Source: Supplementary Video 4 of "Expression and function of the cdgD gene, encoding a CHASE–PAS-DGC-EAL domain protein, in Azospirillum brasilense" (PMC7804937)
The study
The authors disrupt cdgD in the plant-associated soil bacterium Azospirillum brasilense Sp245. The gene encodes a protein with predicted domains for both making and breaking down the second messenger cyclic-di-GMP. They compare wild type, mutant and complemented strains for biofilm, surface polymers, motility and wheat root colonization.

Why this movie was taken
It belongs to a set of four, one per strain, filmed under free-swimming conditions in liquid: wild type Sp245, mutant 12-A (cdgD interrupted by a kanamycin-resistance cassette), complemented mutant C-56A, and C-40A. From the file order this is C-40A, the 12-A mutant carrying the empty plasmid, a control for the vector. Single panel, greyscale, no fluorescent marker visible; bacteria appear as small dark bodies on a grey background. There are 127 frames of 640 by 512 pixels. Imaging mode, frame interval and scale are not stated, and no clock or scale bar is printed.

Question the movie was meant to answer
How do individual cells of this control strain behave in liquid, in terms of movement and of association with one another?

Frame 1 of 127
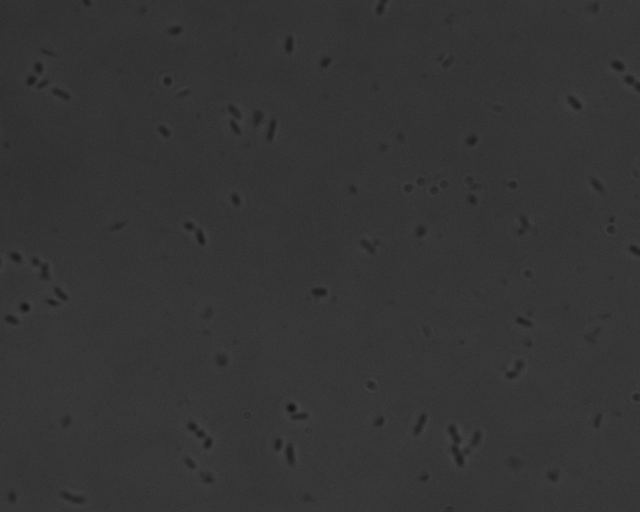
The C-40A population is planktonic and loosely dispersed here: most cells are single short rods or pairs, with a few small groups and no large clump or mat. In *Azospirillum brasilense*, a single polar flagellum drives swimming in liquid, and chemotaxis sets how often a cell reverses or changes direction [PMC8100600]. Cyclic-di-GMP helps decide between roaming and settling: in many bacteria, high levels favour surface polymers and attachment, while low levels favour motility. CdgD has a predicted CHASE sensor and PAS domain linked to both synthesis (DGC) and breakdown (EAL) modules, and later work cites it as acting through net synthesis [PMC9683572]. C-40A lacks intact CdgD and carries only the empty plasmid, so it should behave like the mutant if the vector itself has no effect.

Several rods lie end to end, including a short row of three bodies, which may be recently divided sisters that have not separated or cells stuck at their poles. Round bodies about as wide as a rod could be cells seen end-on, but the small ringed ones could equally be debris. Faint bodies lie out of focus, so the sample has depth. One frame cannot show which cells swim, which only jostle by Brownian motion, or whether neighbours are truly attached; cells that travel together later would support attachment.

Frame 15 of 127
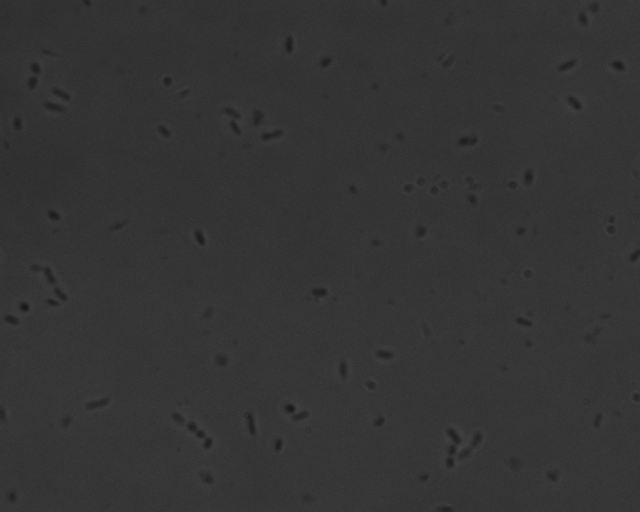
C-40A now splits into two behaviours: some rods swim freely while many others hold position, probably stuck to the glass. The stationary cells stay put as movers travel in different directions between them, so active flagellar swimming explains the displacement better than bulk flow. Losing intact CdgD has therefore not abolished motility, and the empty plasmid does not block it.

One two-body unit, bent in frame 1, crosses several cell lengths while staying together, as expected of unseparated sisters or a pole-linked pair. Other contacts are brief: a rod leaves its partner while that partner remains, and another rod now lies at the end of the three-body row, which has not moved. That newcomer may be docking or only passing. In the branched group, the lower rod gives way to two short bodies, more likely through departure or pivoting than division. The immobile round bodies could be attached end-on cells, but debris is also possible.

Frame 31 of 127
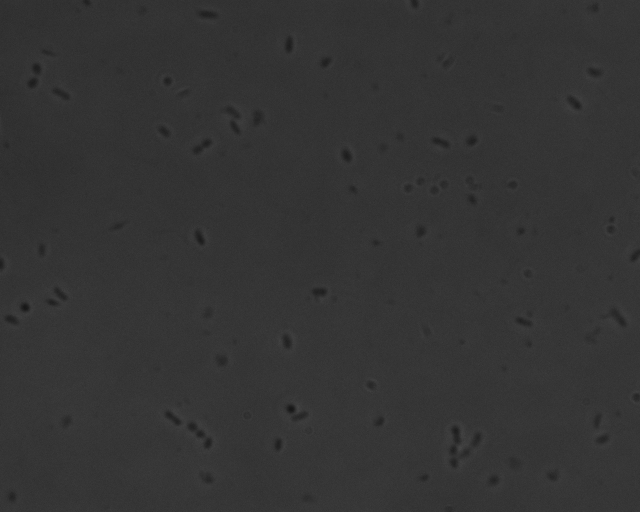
Free-swimming C-40A cells keep meeting stationary ones, and most contacts do not last. The rod at the end of the three-body row in frame 15 was only passing: it soon left, and after a gap a rod again lies there from frame 24, lingering and changing its angle without clearly joining. On the left, a three-body chain breaks up. Its two-body part swims off intact, while the third body stays and circles one fixed point at a distance of about one body length for the rest of the interval. A motile cell held to the glass at one point, by its flagellum or a pole, would circle like this, so this cell probably has a working motor and a tether. Swimming brings cells together often, but adhesion is too weak or rare here to hold most of them.

The branched group is different. Its upper rod pivots toward the line of the two bodies below without leaving, and those bodies shift slightly too. That fits real end-to-end attachment with a flexible joint, through incomplete separation after division or sticky poles. The other anchored cells barely move. The number of cells in groups has not clearly grown, so no aggregation is visible over this short, untimed interval.

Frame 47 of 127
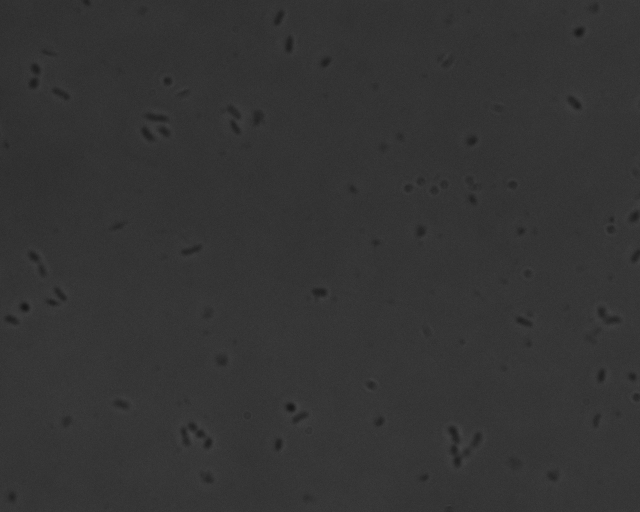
C-40A now forms a cell-to-cell bond in view. The single body that has been circling a fixed point on the left is joined in frame 41 by a darker cell that had lingered a few body lengths away, and the two then circle the same point together, in one direction, for the rest of the interval. Two cells that arrived separately cannot be undivided sisters, so this is adhesion between swimmers, with the motor probably still turning.

The rod left of centre also shows partial attachment. It had stood upright and slightly foreshortened since the start; in frame 33 it swings down, lies flat about a cell width away and then holds its place and angle. No swimmer leaves the spot as it does so, which favours the same cell pivoting on a small contact. Another rod, below the centre, holds briefly and then leaves.

The rod near the three-body row, which I described as not clearly joined, now looks more like a real association: it swings to the row's side early and stays there, hinged near its end. A sticky pole could hold it, though independent attachment to the glass would look the same. A swimmer also stops beside the stationary rod at the top by frame 43. Most encounters still end quickly; two rods newly beside a stationary cell at upper left arrived too late to count as aggregation.

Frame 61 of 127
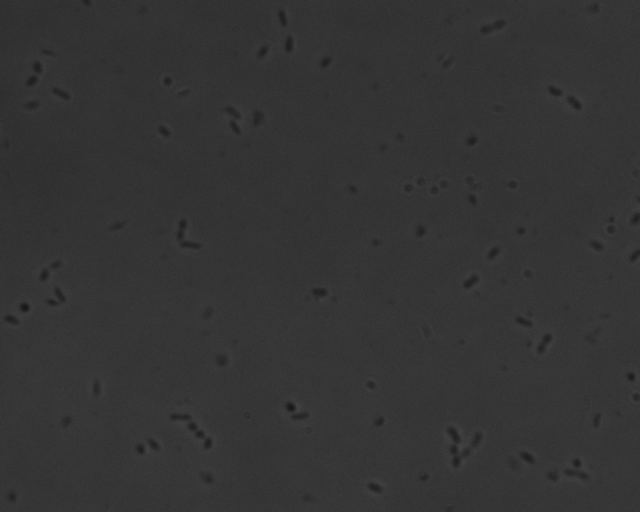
C-40A cells keep both attaching and detaching, so contacts turn over without building a clump. The two rods beside the stationary cell at upper left swim off almost at once and leave it behind, and a rod that had held position beneath the dark round body below centre also disappears. Against these losses, a two-body unit settles near the upper right, and another rod stops end to end with a stationary cell there, changing angle but staying.

The three-body row gives better evidence of a sticky pole: its companion rod swings outward from the row's side while its inner end stays near the row's end. This favours a flexible polar link over a fixed anchor on the glass. The left-hand pair keeps circling its fixed point in one direction, about a sixth of a turn per frame, as a tethered pair driven by a flagellar motor would. Visitors reach the branched group but do not stay, so proximity alone is not enough for adhesion. The two-body unit now touching the rod left of centre has only just arrived.

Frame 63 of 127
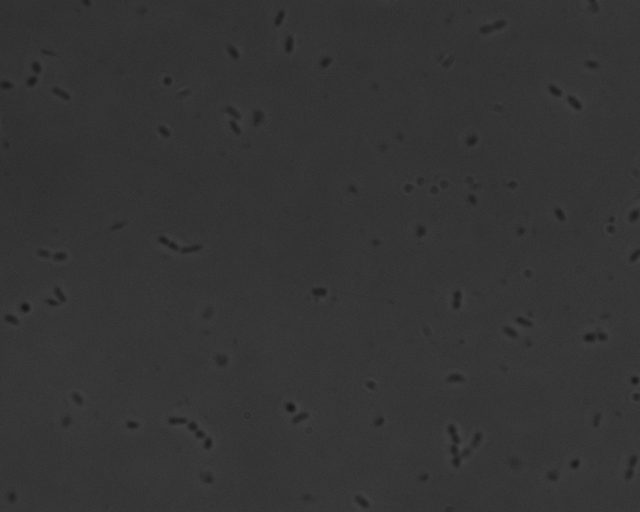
Over only two frame steps, C-40A's brief collisions and lasting links separate clearly. At upper left a swimmer touches the long stationary rod and has gone one frame later. Near the lower right, the faint attached rod is likewise visited by what looks like a two-body unit and is then alone again.

The two-body unit that had just reached the rod left of centre behaves differently. It swings outward from nearly upright while its inner end stays against the rod's end, and the rod itself tilts the other way. Two members turning about a shared end fits a flexible pole-to-pole link, though so short a hold does not prove adhesion. The left-hand pair turns through large angles without parting or moving away, supporting the tethered-pair idea. The three-body row keeps its hinged companion.

Another two-body unit travels and turns intact, so linked cells can still move. Groups show no net growth, and the rod newly beside a stationary cell at right is too recent to judge.

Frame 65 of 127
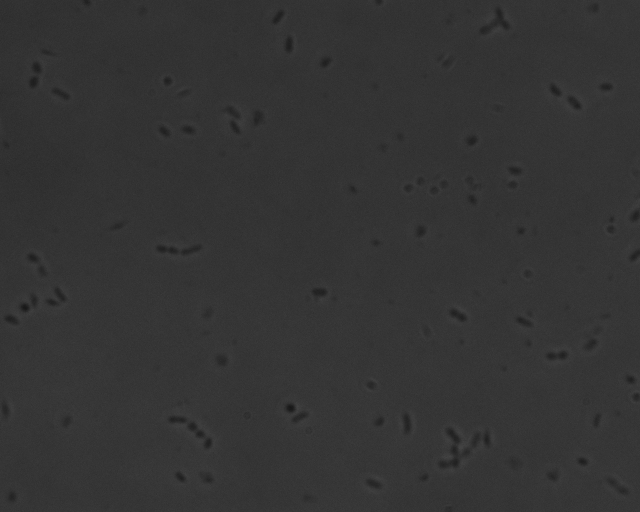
C-40A's linked cells flex and turn without parting, while swimmers still break off quickly. Left of centre, the two-body unit keeps swinging about its contact with the rod until the bodies lie nearly in line; the rod itself barely moves. Persistence across another turn strengthens the case for a flexible pole-to-pole link.

At right, the rod newly beside a stationary cell has left. It and a travelling two-body unit apparently pass each other without sticking, and the unit stays intact, so sharing a swimming path is not enough for adhesion. The left-hand pair turns further in the same direction. Its middle shifts by about a cell length only because the fixed point lies off to one side of the pair, which supports a tether rather than free tumbling.

The branched group's upper rod tilts outward. New cells appear against its lower end and beside its right arm, and another reaches the upper-right two-body unit. All are seen in contact only now, so they could be collisions and do not yet show aggregation.

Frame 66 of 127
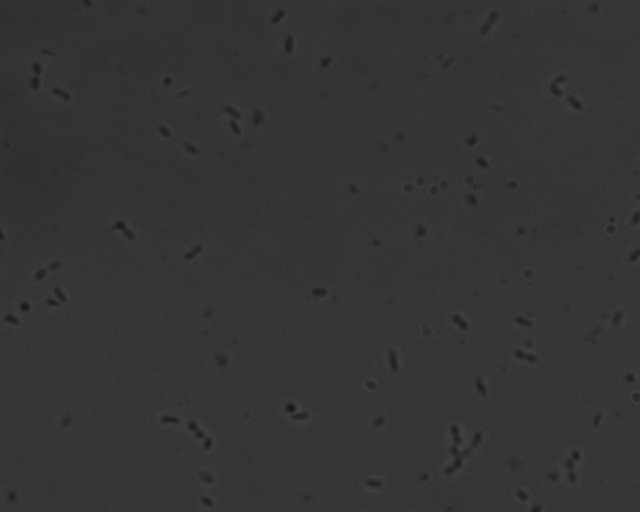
C-40A's end-to-end contacts prove easy to undo. Left of centre, the two-body unit parts from the rod, which keeps its place, so I leaned too far toward a firm polar link: this was a temporary contact. A two-body shape now lies a few cell lengths away and may be the same unit, swum off intact. The three-body row's companion also pulls back, opening a small gap. It could be leaving, or held by a tether too thin to see.

Two of last frame's newcomers were only collisions, since the cells beside the branched group's right arm and at the upper-right two-body unit are gone. The body at the branched group's lower end instead swings around its contact and stays, while the upper rod turns back upright, again showing flexible joints. The travelling two-body unit moves on intact, probably as unseparated sisters. The left-hand pair, which formed when one swimmer met another, circles on without parting, so a bond between strangers can also withstand flagellar turning. A new three-body group at lower right is too recent to call aggregation.

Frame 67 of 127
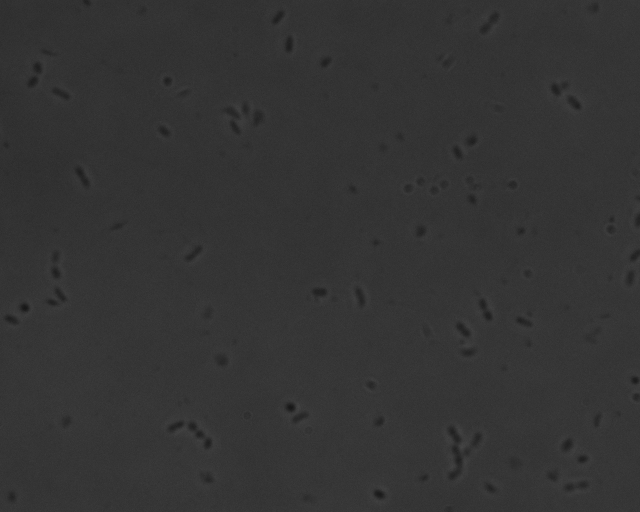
C-40A shows the contrast between collision and linkage again. The three-body group at lower right, too recent to judge in frame 66, has already come apart into separate rods and a two-body unit, so it was probably just swimmers crossing paths.

The three-body row's companion does the opposite. It swings back and nearly closes the gap that opened last frame, so it was not leaving; a tether too thin to see would explain the return, though chance drift of a nearby cell could do the same. The branched group keeps its lower-end body, which swings more into line, while its upper rod tilts outward again. The left-hand pair turns upright without parting, and a two-body unit probably matching the earlier traveller has moved several cell lengths intact.

A swimmer now lies among the upper group left of centre, but only in this frame. Partners are being exchanged without net clumping, consistent with active motility and weak or rare adhesion.

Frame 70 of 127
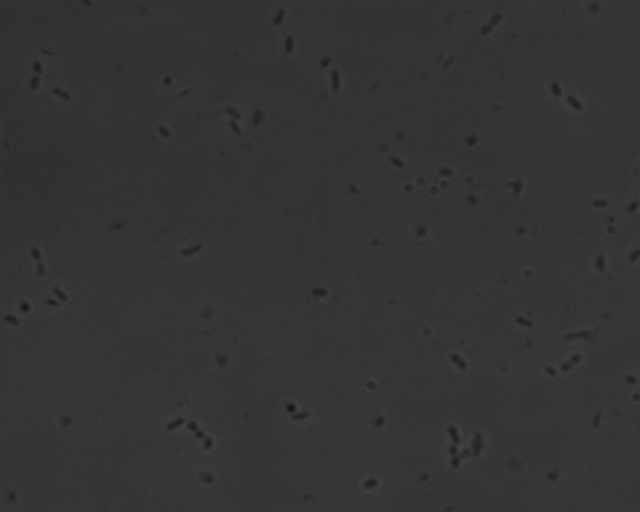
C-40A keeps its polar motor working while its contacts stay loose. One rod, probably the same cell throughout, runs about three body lengths per frame along its own axis in a nearly straight line, past the centre to a stationary cell above it. Similar steps along the cell axis fit flagellar propulsion, not drift or Brownian motion. Its contact with that cell is new and could be only a collision.

The branched group loses the body at its lower end, which held and swung for several frames before leaving. I took it as an example of flexible joining, but it was a reversible attachment. A swimmer now lies against the right arm. The swimmer in the upper group left of centre stayed one more frame and then left.

The left-hand pair makes another half turn in its usual direction, its members keeping their distances from the same fixed point, as expected of a tethered pair. The three-body row keeps its companion. Links of different durability coexist, still without net clumping.

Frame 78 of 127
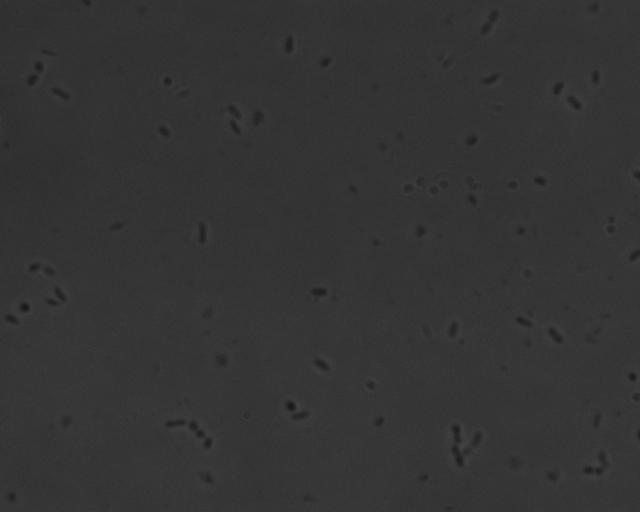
C-40A cells keep changing swimming course and contacts. One rod on the right, probably the same cell throughout, travels along its long axis on a gently curving path at about two body lengths per frame, then between frames 76 and 78 doubles back twice in steps of about one to one and a half. Doubling back along its own axis fits motor reversals, which this species is known for [PMC8100600]. The swimmer against a stationary cell above centre left within a frame, confirming a collision. One rod of the top pair departs after holding there since about frame 43, a long but reversible attachment.

The rod left of centre turns gradually, swings level to the far side, then stands upright again where it stood before its frame 33 pivot. It probably remains held by a small contact that lets it flip between poses. The branched group loses its visitor. Its two lower bodies now look like one tilted rod, with the constriction above instead; this near-reversal of the frame 15 change favours pivoting or rolling, though cell exchange is possible. The three-body row's companion swings toward level, its inner end still beside the row. The left-hand pair keeps circling, pausing for one frame. The three-body shape at lower right is too new to call aggregation.

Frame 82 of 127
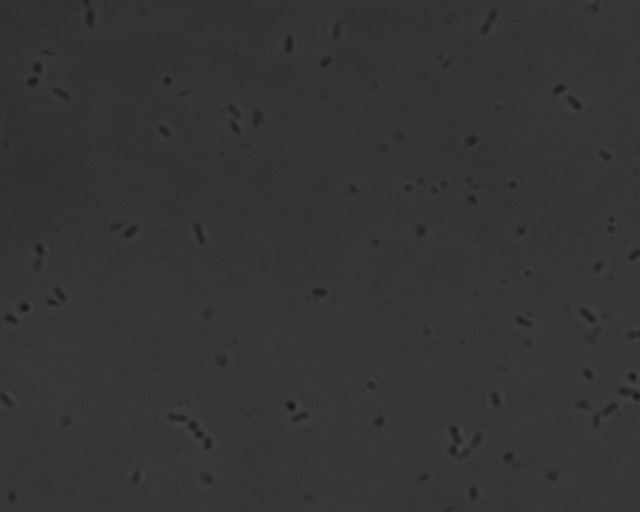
C-40A's flagellar swimming continues to bring cells together, while individual contacts differ in how long they hold. One rod, probably the same cell throughout, swims from near the centre to beside a faint stationary rod on the left, at roughly two to four body lengths per frame. That favours propulsion over Brownian motion. Another, at right, advances only about half a body length per frame while turning through large angles, more like tumbling or hindered swimming.

The three-body shape at lower right has gone from its earlier place; a similar shape crosses past the faint attached rod and is no longer recognizable by frame 82. It may have been a travelling unit or briefly regrouped swimmers. One rod does linger at the attached rod for three frames, possibly a reversible attachment.

The branched group's lower arm shortens at the end as its short link lengthens, through pivoting or loss of a body. The rod left of centre keeps the upright pose it regained. The left-hand pair keeps circling and the three-body row's companion keeps turning, neither parting.

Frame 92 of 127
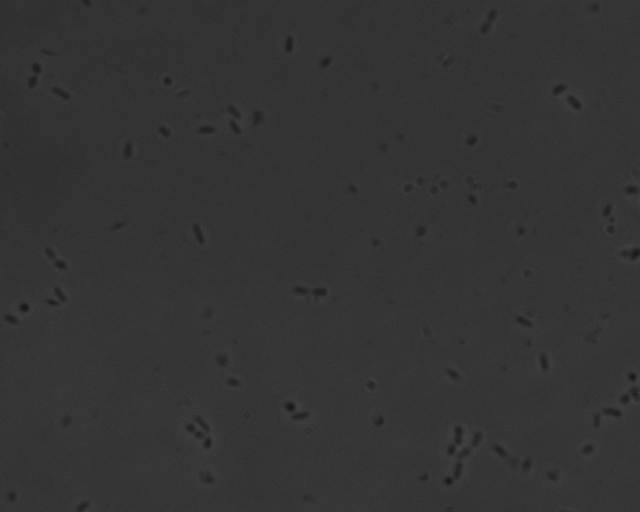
C-40A cells keep showing both longer-lasting and fleeting contacts. The rod that had lingered three frames beside the faint attached rod at lower right is still there. It holds its place throughout, then tilts nearly level, while other swimmers come alongside and leave within a frame or two. This strengthens the case for adhesion, although separate attachment to the glass remains possible.

The three-body row's companion swings repeatedly from the row's end, then changes its hold: in frame 91 its inner end slides past that end, and by frame 92 a rod of the same length lies along the row's opposite side, shifted toward the other end. One cell sliding across is likelier than replacement by another swimmer, and it means the contact moves, so it is not a fixed polar hinge. The left-hand pair keeps circling with another one-frame pause; swimming pauses are known for this species' motor [PMC8100600].

The visitor at the faint left rod proves to have been a collision, as does a rod briefly beside the stationary cell left of centre. A dark round body settles just below the branched group and is joined by a rod at the end. That contact and a new one at the central stationary cell are too recent to judge, so clumping is still not established.

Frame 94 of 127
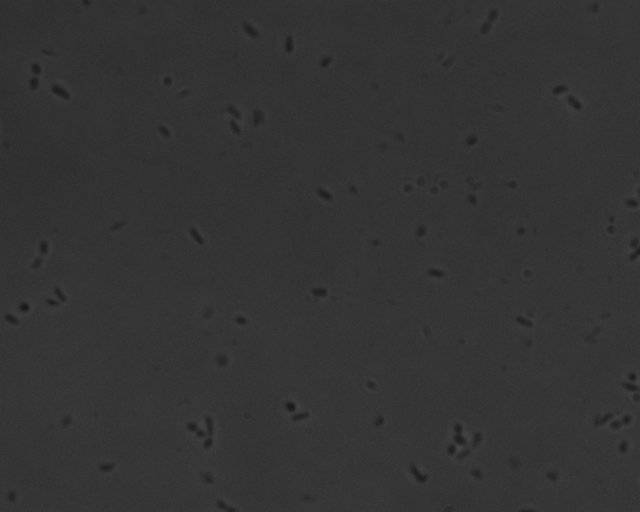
C-40A's swimmers again break away quickly, while a few contacts flex and hold. Both end contacts I left undecided at frame 92 are undone: the central stationary cell is alone one frame later, and a rod that is probably its visitor runs off roughly along its long axis at three to four body lengths per frame, so flagellar thrust is strong enough to end such contacts. Below the branched group, the rod swings round the dark round body it had joined, and by frame 94 both have gone from that place.

At the faint attached rod, by contrast, the lingering cell swings upright and back to a slant without leaving, supporting flexible adhesion. A two-body unit draws up beside it and pivots into a chain-like cluster, too new to call aggregation.

The three-body row's companion swings outward from its folded position with its lower end now at the opposite end of the row from where it began, so it has re-docked and is turning about a new contact. The left-hand pair turns from slanted through level to upright without parting.

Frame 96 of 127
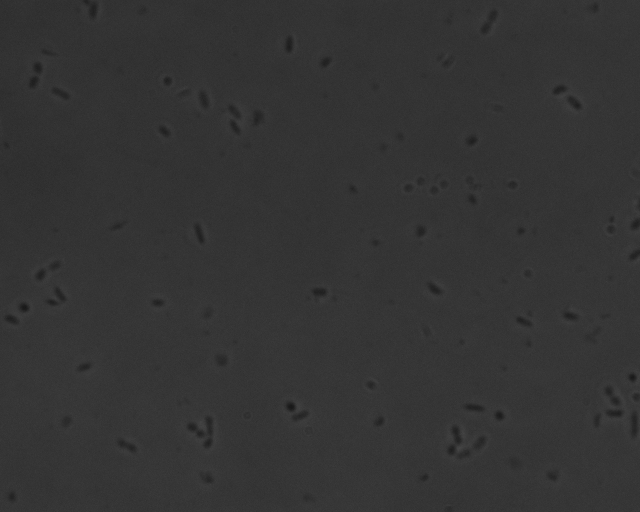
C-40A's flagellar propulsion keeps pace with its contacts. Two rods, tracked by matching steps, run along roughly parallel, gently curving paths from near the centre toward the lower right, at about four body lengths per frame. A two-body unit near the bottom apparently runs intact the opposite way, so flow cannot explain both. The leading rod passes close by a stationary cell without sticking.

The chain-like cluster at the faint attached rod breaks up within a frame, so it was not aggregation. The lingering rod itself stays: a rod of the same length lies nearly level in the same place, across a small gap from the attached rod. Holding through that crowding strengthens the adhesion reading, although attachment to the glass would look the same. A body between the branched group's upper rod and right arm is there for one frame only.

The left-hand pair keeps circling its fixed point without parting. The three-body row's companion tilts inward and returns upright on its new contact, again turning without letting go.

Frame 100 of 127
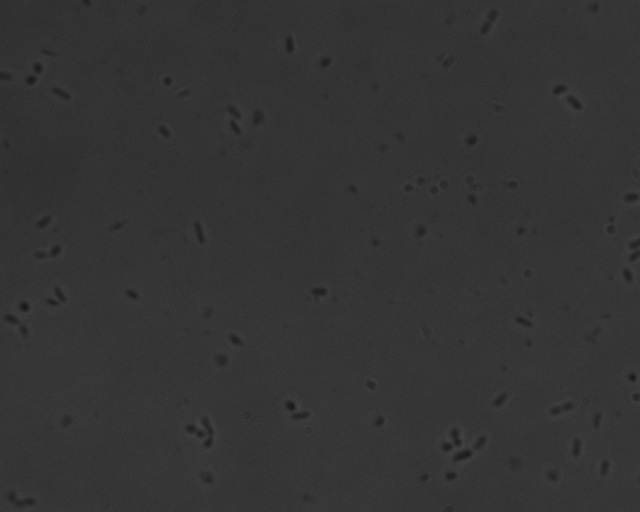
C-40A's attachments remain reversible. The faint attached rod at lower right loses its neighbour as several cells crowd around it, and stands alone at the end. That neighbour had held its place from about frame 80, so even a contact that outlasts many collisions can be undone. A two-body unit beside it apparently swims off intact, roughly along its long axis, so its internal bond withstands flagellar thrust better than that contact did.

Another two-body unit, at lower left, barely moves for one frame, then probably travels two to four body lengths per frame to a stationary cell in the corner, which suggests a pause before resumed swimming. The trailing rod of the earlier two slows beside a stationary cell and leaves within a frame, so that contact was also only a collision.

The left-hand pair circles until its darker member has changed ends, then halts for one frame, without parting. The three-body row's companion leans inward with its lower end still at the row, turning on its new contact. A dark body hovers below the branched group. The new contacts at left and at the branched group are too recent to show clumping.

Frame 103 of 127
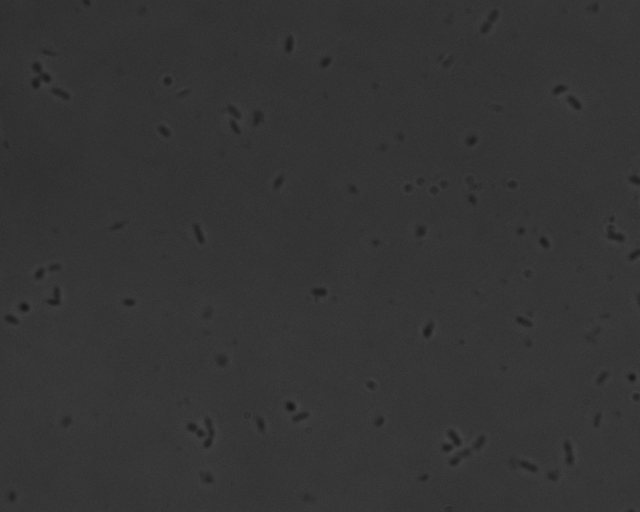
C-40A cells alternate between turning nearly in place and running. A rod left of centre, probably the same cell throughout, swings from slanted to upright with little displacement, then runs roughly along its axis at four to five body lengths per frame. A reorientation followed by renewed flagellar thrust would explain this, although the flagellum cannot be seen.

The left-hand pair turns about half a circle in even steps and in its usual direction, its centre following a small arc round the same fixed point. That fits a tether placed off-centre in the pair better than free circling, which would drift.

The undecided contacts at left are undone, and the branched group loses its dark visitor. The body that hovered below the group moves up to its lower end, probably a new docking. At the right edge, a two-body unit reaches a small ringed body and stays against it for its first frames. The three-body row's companion returns upright on its contact. A swimmer has just reached the upper-left group, too late to judge.

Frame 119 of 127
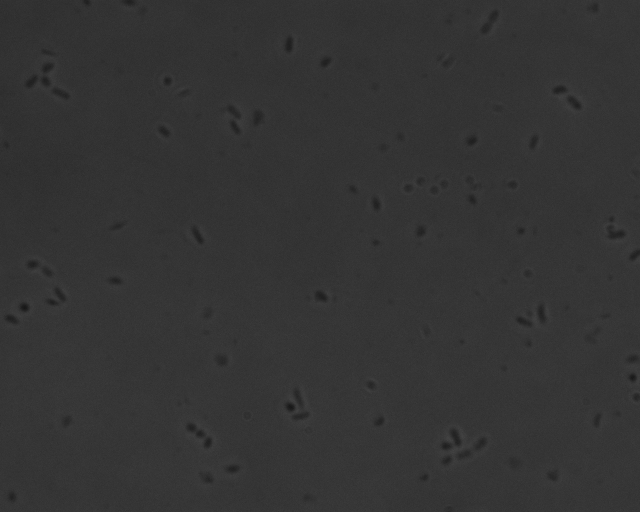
C-40A's longest-followed contact comes undone. The three-body row's companion still stands at the row's end late in the interval, after another swimmer has come alongside and gone, then swings across the end in frame 117 and is free in frame 118, leaving the row intact. A rod of its unusual length is next seen about three body lengths away, then beside the dark round body, so it probably swam off at once. A shorter rod now near the row came in from the other side and is a different cell.

The upper-left group does the opposite: the newcomer is retained, with four bodies there throughout while the three short ones turn round one another, suggesting flexible adhesion. The two-body unit at the right edge also stays, first moving round the small ringed body and then settling against one side. The branched group receives several visitors and keeps none; a gap opens beside its lower-end body. The central stationary cell tilts and shifts just after another cell overlaps it, so its hold is partial. The left-hand pair keeps circling without parting, apart from a pause of about two frames.

A few gains and one loss leave no large clump. A new neighbour of a stationary rod at right has only just appeared.

